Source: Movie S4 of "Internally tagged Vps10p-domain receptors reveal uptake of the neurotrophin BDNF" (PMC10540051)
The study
The authors build versions of all Vps10p-domain sorting receptors (Sortilin, SorLA, SorCS1-3) with a fluorescent protein inserted inside the extracellular/luminal part rather than at an end, and test where these receptors go in cells and how they behave.

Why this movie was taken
It belongs to a series filming each tagged receptor together with an early endosome marker. COS7 cells were transfected with SorCS2-tdTomato (magenta, the receptor) and GFP-Rab5 (green, early endosomes); overlap appears white. Live confocal imaging at 37 °C. After a title card there are four panels: top left GFP-Rab5 alone (grey), top right SorCS2-tdTomato alone (grey), bottom left merge with a box, bottom right apparently the boxed area enlarged. Scale bar 10 µm (in the merge). The caption gives recording at 4.48 frames per second and display at 2; the title card says 1 movie second equals 2.24 s. These do not agree, so real timing is uncertain; no running clock is visible in the frames seen.

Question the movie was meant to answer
Where is the SorCS2 signal relative to the Rab5 signal, and how do the two behave over time?

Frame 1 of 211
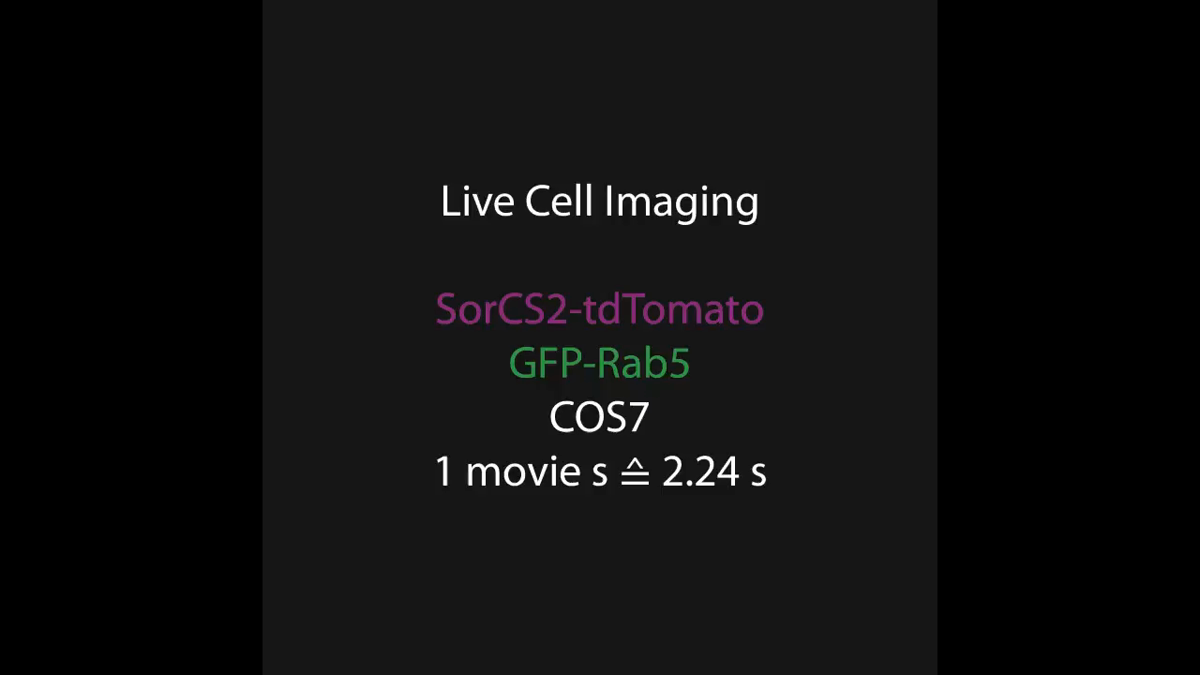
The system is the endosomal sorting machinery of COS7 cells, flat kidney-derived fibroblast-like cells whose thin periphery makes single endosomes easy to follow. SorCS2 is a single-pass Vps10p-domain receptor: its large ectodomain faces the cell exterior or the organelle lumen, and its short tail faces the cytosol, where adaptors can direct traffic. Newly made Vps10p-domain receptors generally pass through the ER and Golgi; those reaching the surface can be internalised, enter early endosomes, and then be recycled, sent back to the Golgi or degraded. Here tdTomato sits within the luminal part, leaving the tail free, and reports the receptor wherever it resides.

Rab5 is a cytosolic-side GTPase. In its GTP-bound form it holds onto early endosome membranes and recruits effectors for tethering, fusion and motility; after GTP hydrolysis it can be extracted to the cytosol. GFP-Rab5 therefore marks early endosomes over a soluble background, though overexpression can enlarge them.

The experiment asks whether SorCS2 occupies these endosomes, and whether the two proteins travel together, which would argue for a shared carrier better than static overlap does.

This frame is a title card naming the constructs and cell line; no cell is visible, so the receptor's distribution is still unknown.

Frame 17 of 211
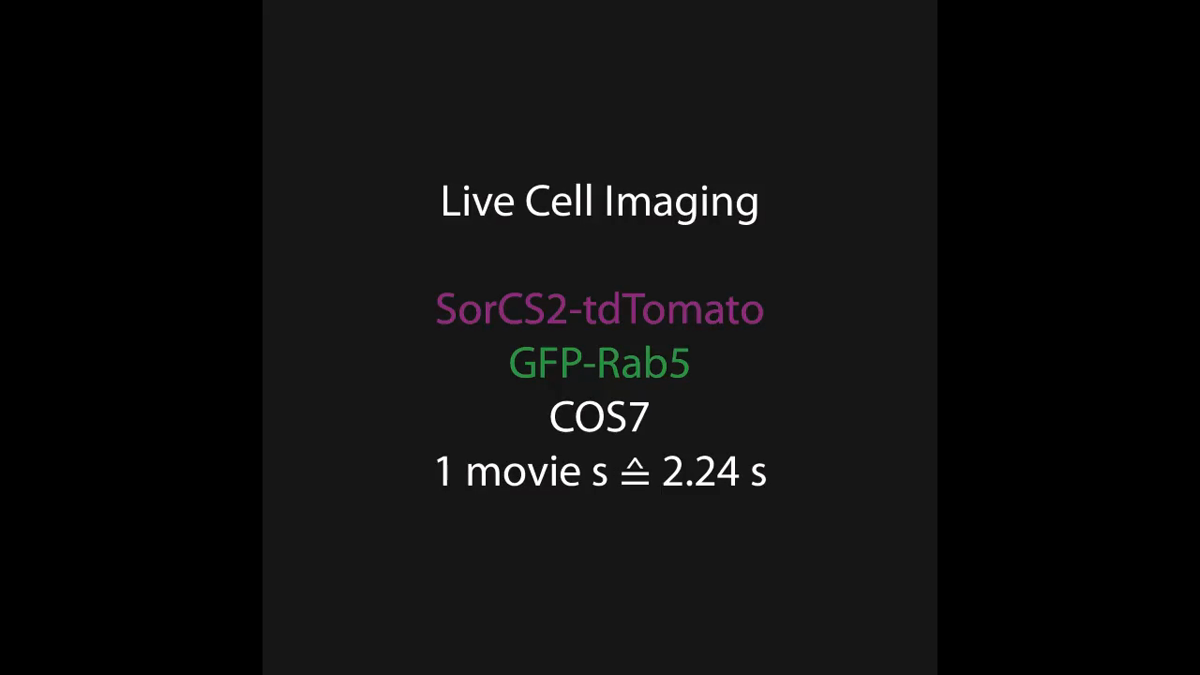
The COS7 cells have still not come into view: the title card holds unchanged through this interval, so nothing can yet be said about where SorCS2 or Rab5 sits or how either moves. These frames are not a biological time zero either, since the card's duration tells us nothing about time passing in the cell.

One point will matter once the cells appear. Both proteins are made from transfected constructs and should already be spread along their routes when filming starts, so the movie will probably sample ongoing traffic rather than a synchronised wave of receptor entering endosomes. A SorCS2 signal on a Rab5-positive endosome would therefore show that the receptor is there, but would not by itself reveal whether it arrived from the cell surface or from the Golgi.

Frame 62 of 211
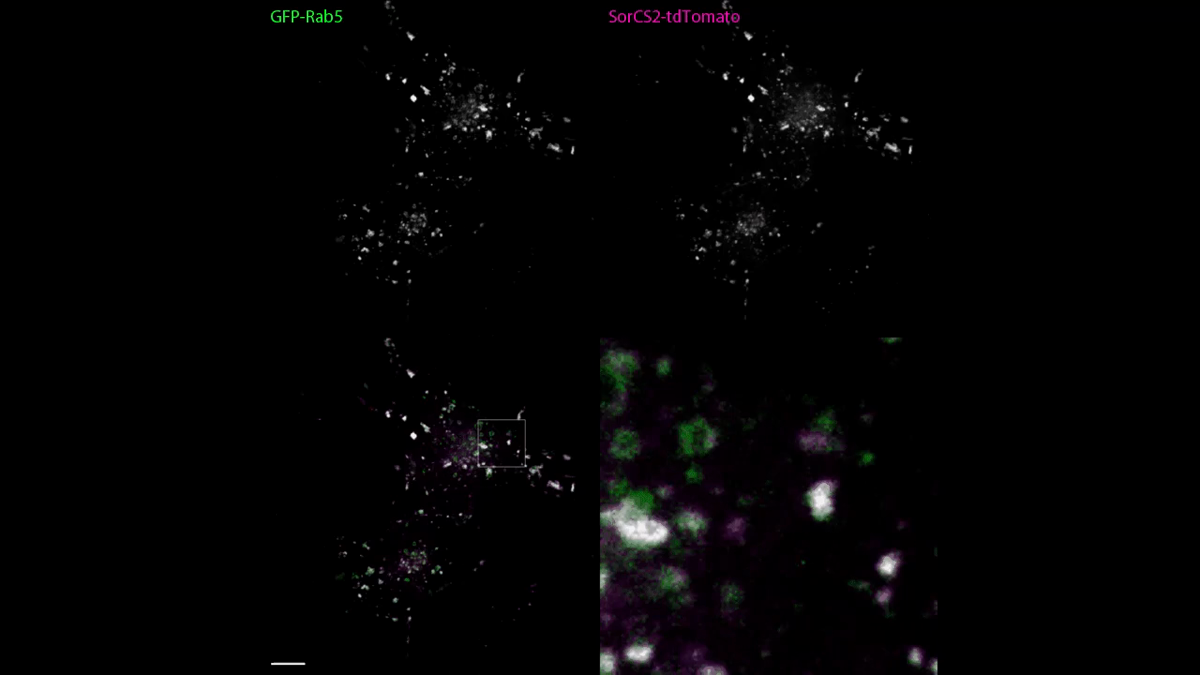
SorCS2 occupies much of the Rab5-positive early endosome population in what look like two COS7 cells: many peripheral endosomes carry both proteins, and both signals also concentrate in the central region of each cell. The overlap is uneven. In the enlarged region, the brightest compartments are rich in both, whereas a Rab5 ring about 1.5 µm across has SorCS2 mainly along one side. Rab5 coats the limiting membrane, so the ring is probably a swollen endosome, perhaps enlarged by Rab5 overexpression; the one-sided SorCS2 could be a sorting subdomain or a separate carrier lying against it, which this resolution cannot distinguish.

A few spots carry mostly SorCS2, and a finer SorCS2 haze fills the upper cell's centre, possibly Golgi, ER or small carriers. These varying ratios argue against simple channel bleed-through, though saturation could exaggerate the match in the brightest spots. Shared movement remains untested, since this is the first view of the cells.

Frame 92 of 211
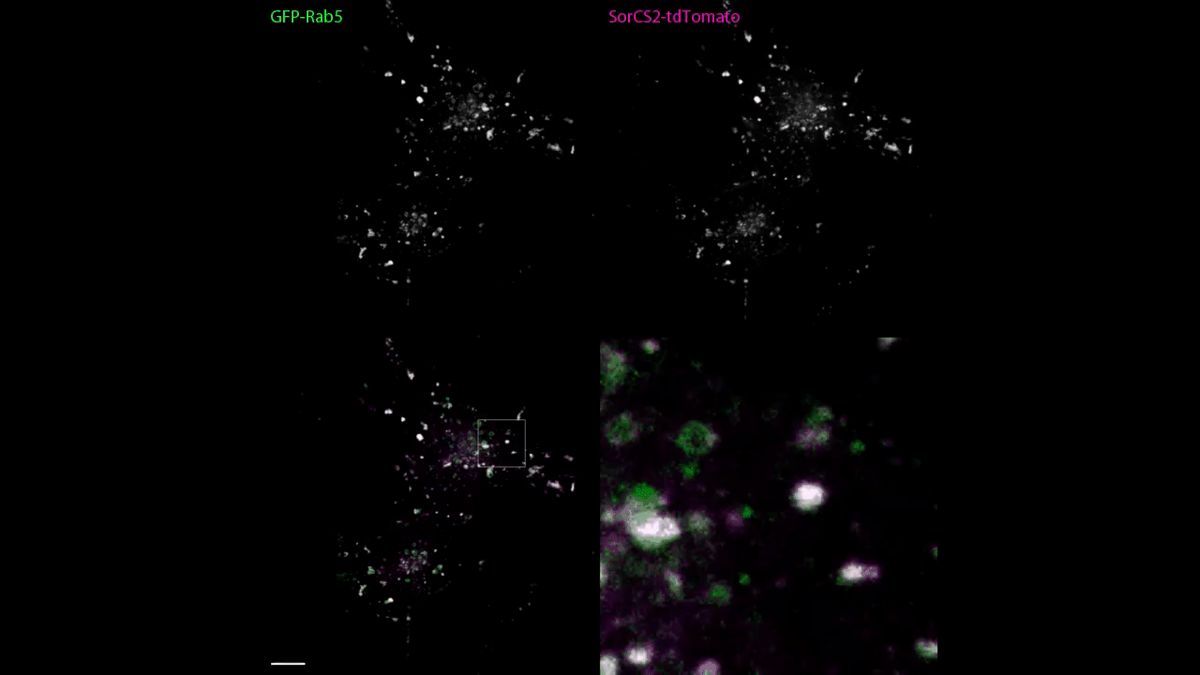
SorCS2 and Rab5 now travel together, which supports a shared endosome more strongly than overlap alone. Near the edge of the enlarged region, a bright endosome carrying both proteins moves about 1.5 µm toward the cell centre, and another in the upper cell shifts inward by nearly 2 µm with matching displacement in both channels. Dynein pulling along microtubules probably drives these moves, though neither is labelled.

The first endosome also meets a smaller SorCS2-rich spot that began just beside it. The two come into contact, and the spot then swings around and moves along as a SorCS2-rich end. This could be tethering, early fusion or a bud linked from the start; full mixing is not seen.

Most neighbours barely move. The swollen Rab5 ring keeps its SorCS2 on the same side, which makes a passing carrier less likely and favours a lasting subdomain or a stably docked vesicle.

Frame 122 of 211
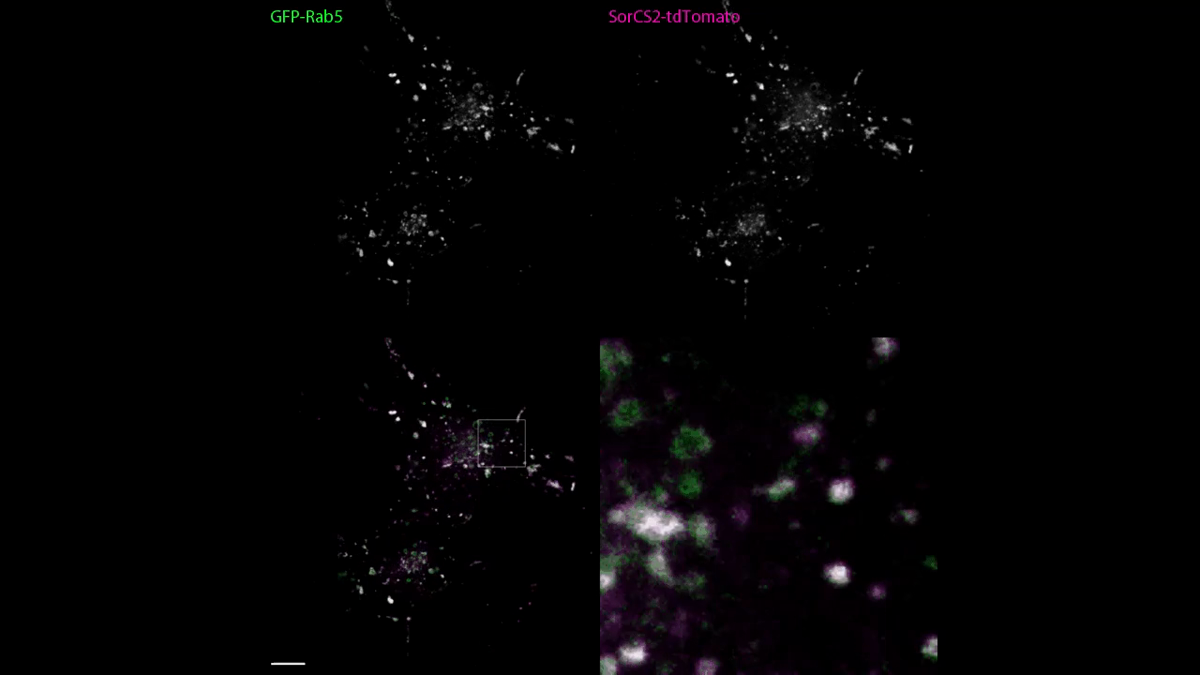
An early endosome appears to divide and pass SorCS2 to both products. In the enlarged region, a compact endosome rich in both proteins first puts out a Rab5-richer lobe toward the cell centre. By the end, an elongated carrier holding both proteins lies on that side, while the bright remainder sits about 2.4 µm away after an outward jump of nearly 1.5 µm. The two products together retain about three quarters to four fifths of the starting endosome's signal in each channel, as expected if its contents were shared out. Opposing dynein and kinesin pulls probably help stretch and cut such membranes, but two endosomes that had only been touching could also part this way.

The SorCS2-rich spot riding on the neighbouring endosome has also come away, ending about 1.8 µm off with less Rab5 relative to SorCS2 than before. Either it was tethered and let go, or it budded off as a SorCS2-enriched carrier, as expected in recycling or retrieval.

The swollen Rab5 ring keeps its SorCS2-rich patch on the side facing the cell edge, though the contrast with the rest of the ring is lower than before, so a lasting subdomain or docked vesicle is still possible. A Rab5-rich, SorCS2-poor compartment capping the cluster nearer the cell centre stretches outward and is then no longer found there; it may have moved off.

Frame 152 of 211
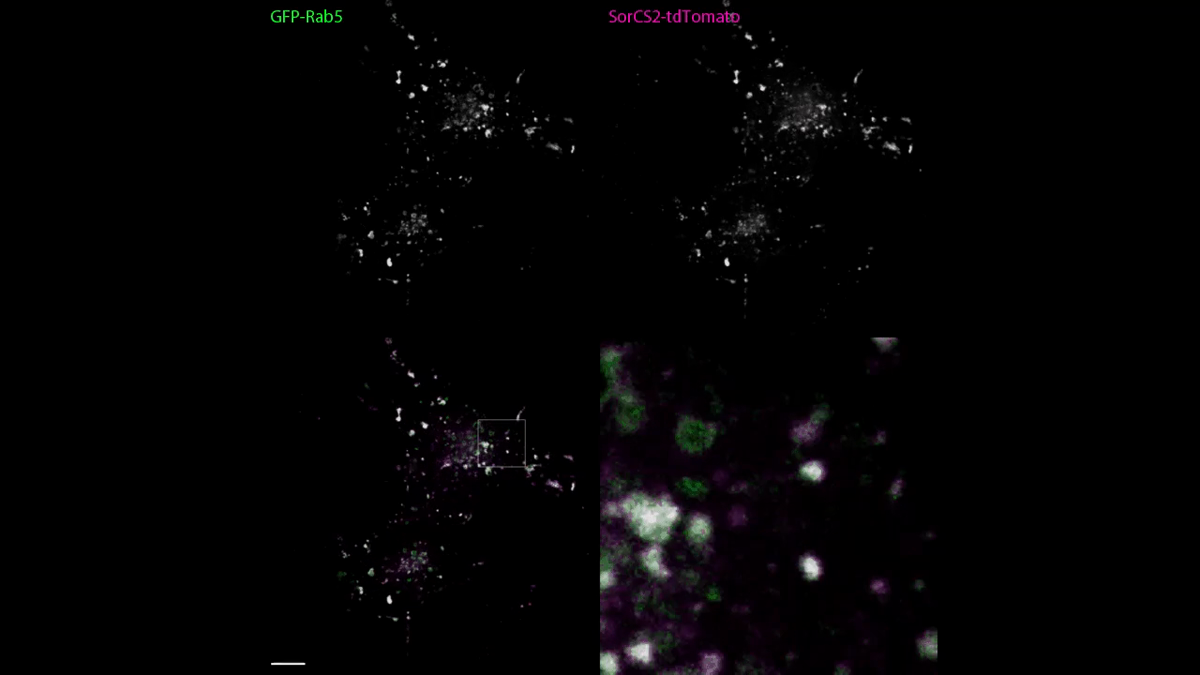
The two endosomes carrying both proteins in the peripheral part of the enlarged region move inward by about 1.4 and 1.1 µm, mostly in one late step after shifting only 0.2–0.4 µm. Both signals shift together, further support for one shared membrane, while neighbours stay in place. Such stop-and-go motion would fit intermittent dynein pulling. The SorCS2-rich spot that left one of them stays put, so they are now almost 3 µm apart, strengthening the case that they are truly separate.

The elongated carrier from the apparent division rounds up, then is no longer resolved, while its bright partner ends between their two former positions. The partner gains neither Rab5 nor SorCS2 signal when the carrier vanishes, although the carrier held about half as much Rab5 as it did. Refusion is therefore not supported, and the carrier more likely left the focal plane or moved away.

Nearer the cell centre, a cluster showing several lumen-like gaps becomes a compact mass rich in both proteins. Rab5 effectors could be tethering or fusing these endosomes, but simple crowding is possible. The swollen Rab5 ring still carries a SorCS2 patch on its outward side midway, but the patch is fainter and less clearly one-sided at the end.

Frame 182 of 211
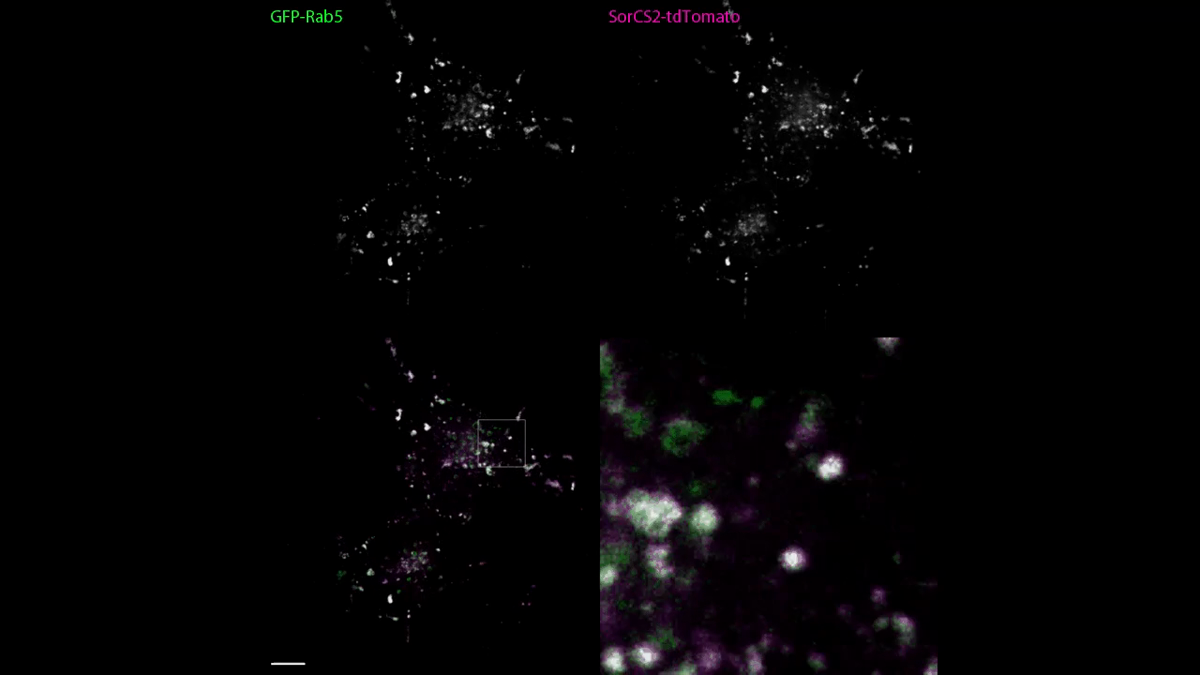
SorCS2-loaded early endosomes move in both directions while remaining intact carriers. Near the edge of the enlarged region, one bright endosome drifts inward and its neighbour outward, each by about 0.8 µm and with both proteins together. Opposite paths rule out whole-cell or stage drift and fit independent dynein or kinesin pulls on each endosome.

A separate Rab5 population carries little SorCS2. Two compact Rab5 spots appear near the swollen ring; one may have travelled outward by about 1.2 µm, while another spot fades. Rab5 recruitment alone therefore does not determine receptor content, perhaps because these endosomes receive or retain less of it. The ring itself remains dominated by Rab5, but its modest SorCS2 now gathers about a quarter turn from the side that held it earlier. The patch may have moved along the membrane, the endosome may have turned, or a different small carrier may lie against it.

An elongated body above the outward-moving endosome keeps a SorCS2-rich end and a Rab5-richer end throughout, consistent with sorting domains or two docked compartments. The compact cluster again shows lumen-like gaps, and a bridge to the compartment beneath it forms and then opens. Such reversible contact fits tethering or crowding better than complete fusion.

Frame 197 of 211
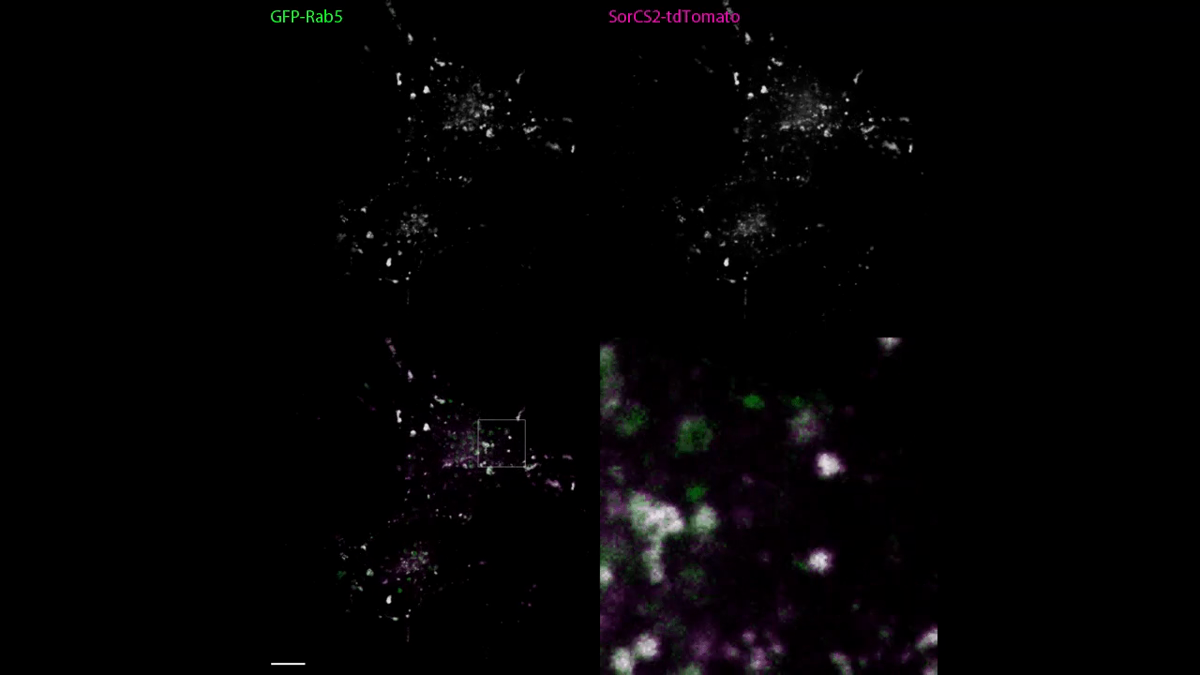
SorCS2 stays with its early endosome through another directed run. Near the edge of the enlarged region, the lower bright endosome reverses its earlier inward drift and moves outward by about 1.1 µm with both proteins together, while its neighbour barely shifts. Kinesin probably now dominates on this one endosome. A small Rab5-rich tail trails behind it, possibly a stretched membrane tubule or a small endosome alongside.

Closer to the cell centre, the SorCS2- and Rab5-rich cluster becomes angular, and the compartment beneath it is joined again as a stalk, having touched and parted before. Both proteins fill the bridge. This repeated contact fits tethering, perhaps with membrane continuity, but close apposition would look the same.

The elongated body's SorCS2 becomes rounder and its two ends less distinct, so its apparent sorting domains may be mixing, or it has rotated. The compact Rab5 spots remain SorCS2-poor and may have moved outward by about 1.2 and 1.6 µm, though one could have faded while another appeared. The swollen Rab5 ring is still mostly Rab5, with its modest SorCS2 patch kept close to the side where it had recently gathered.

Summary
SorCS2 is a transmembrane sorting receptor carried in endosome membranes, while Rab5 attaches to their cytosolic face and recruits effectors that tether, fuse and move them. I give times as frame numbers because the stated rates conflict. The title card fills frames 1–61; the cells then appear as only ten distinct images, each held for about 15 frames, so paths between images are inferred. At the caption's rate the longest tracked step in the enlarged region would need about 6.5 µm/s, implausibly fast for microtubule motors; at the card's rate it needs about 1.3 µm/s. At frame 62, most endosomes in two COS7 cells carry both proteins, alongside Rab5-rich, SorCS2-poor compartments and a few SorCS2-rich spots.

Between frames 62 and 92, bright endosomes move inward by 1.5–2 µm with both signals together. By frame 122, one appears to divide, both products carrying both proteins, and a SorCS2-rich spot leaves another. By frame 152, the elongated product is no longer resolved; its partner gains no signal, so refusion is not supported. Endosomes then move in opposite directions (152–182), and one reverses outward (182–197), probably through dynein and kinesin. Throughout, the overall distribution holds steady while individual endosomes move and remodel, as expected of ongoing traffic.

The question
SorCS2 lies largely on or in Rab5-positive early endosomes: about 90% of detected Rab5 spots carry SorCS2 and about 80% of SorCS2 spots carry Rab5, against about 30% of Rab5 spots when one signal is shifted. The overlap is incomplete in both directions. In the companion SorCS1b movie the two signals match far less well (correlation about 0.4, against 0.9 here), so such overlap is not automatic with these tags. The two proteins behave as passengers of the same endosomes: their signals move, slow and reverse together (62–92, 122–152, 152–197), and across both cells their displacements agree closely.

The movie answers location and co-movement clearly for the bright peripheral endosomes. It answers only partly for the crowded cell centre, where compartments are not resolved. It does not show where the receptor came from, where it goes next, or whether Rab5 controls its transport. Overexpression may also inflate the overlap.

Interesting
1. The swollen Rab5 ring carries a SorCS2 patch facing the cell edge through frame 137; it weakens by 152, and a patch lies about a quarter turn away at 182–197. The ring's total SorCS2 signal stays nearly constant, so export is not supported. A rotating endosome, a mobile subdomain or an exchanged docked vesicle could explain it. Faster volumetric imaging with EEA1 and retromer markers would test this.

2. A SorCS2-rich spot rides on a double-positive endosome (77–92), then lies apart with less Rab5 (107–152). Separation is likely; true budding is uncertain. Faster imaging with retromer, Rab4 or Rab11 markers, and a SorCS2 tail mutant, could distinguish a recycling or retrieval carrier from brief docking.

3. The cluster near the cell centre compacts (137–152), bridges to the compartment beneath it (167), parts (182) and joins again as a stalk (197). Tethering without complete fusion is plausible, with moderate confidence; focus or crowding could mimic it. Photoactivating SorCS2 in one lobe would test whether membrane is shared, and correlative electron microscopy would show any bridge.

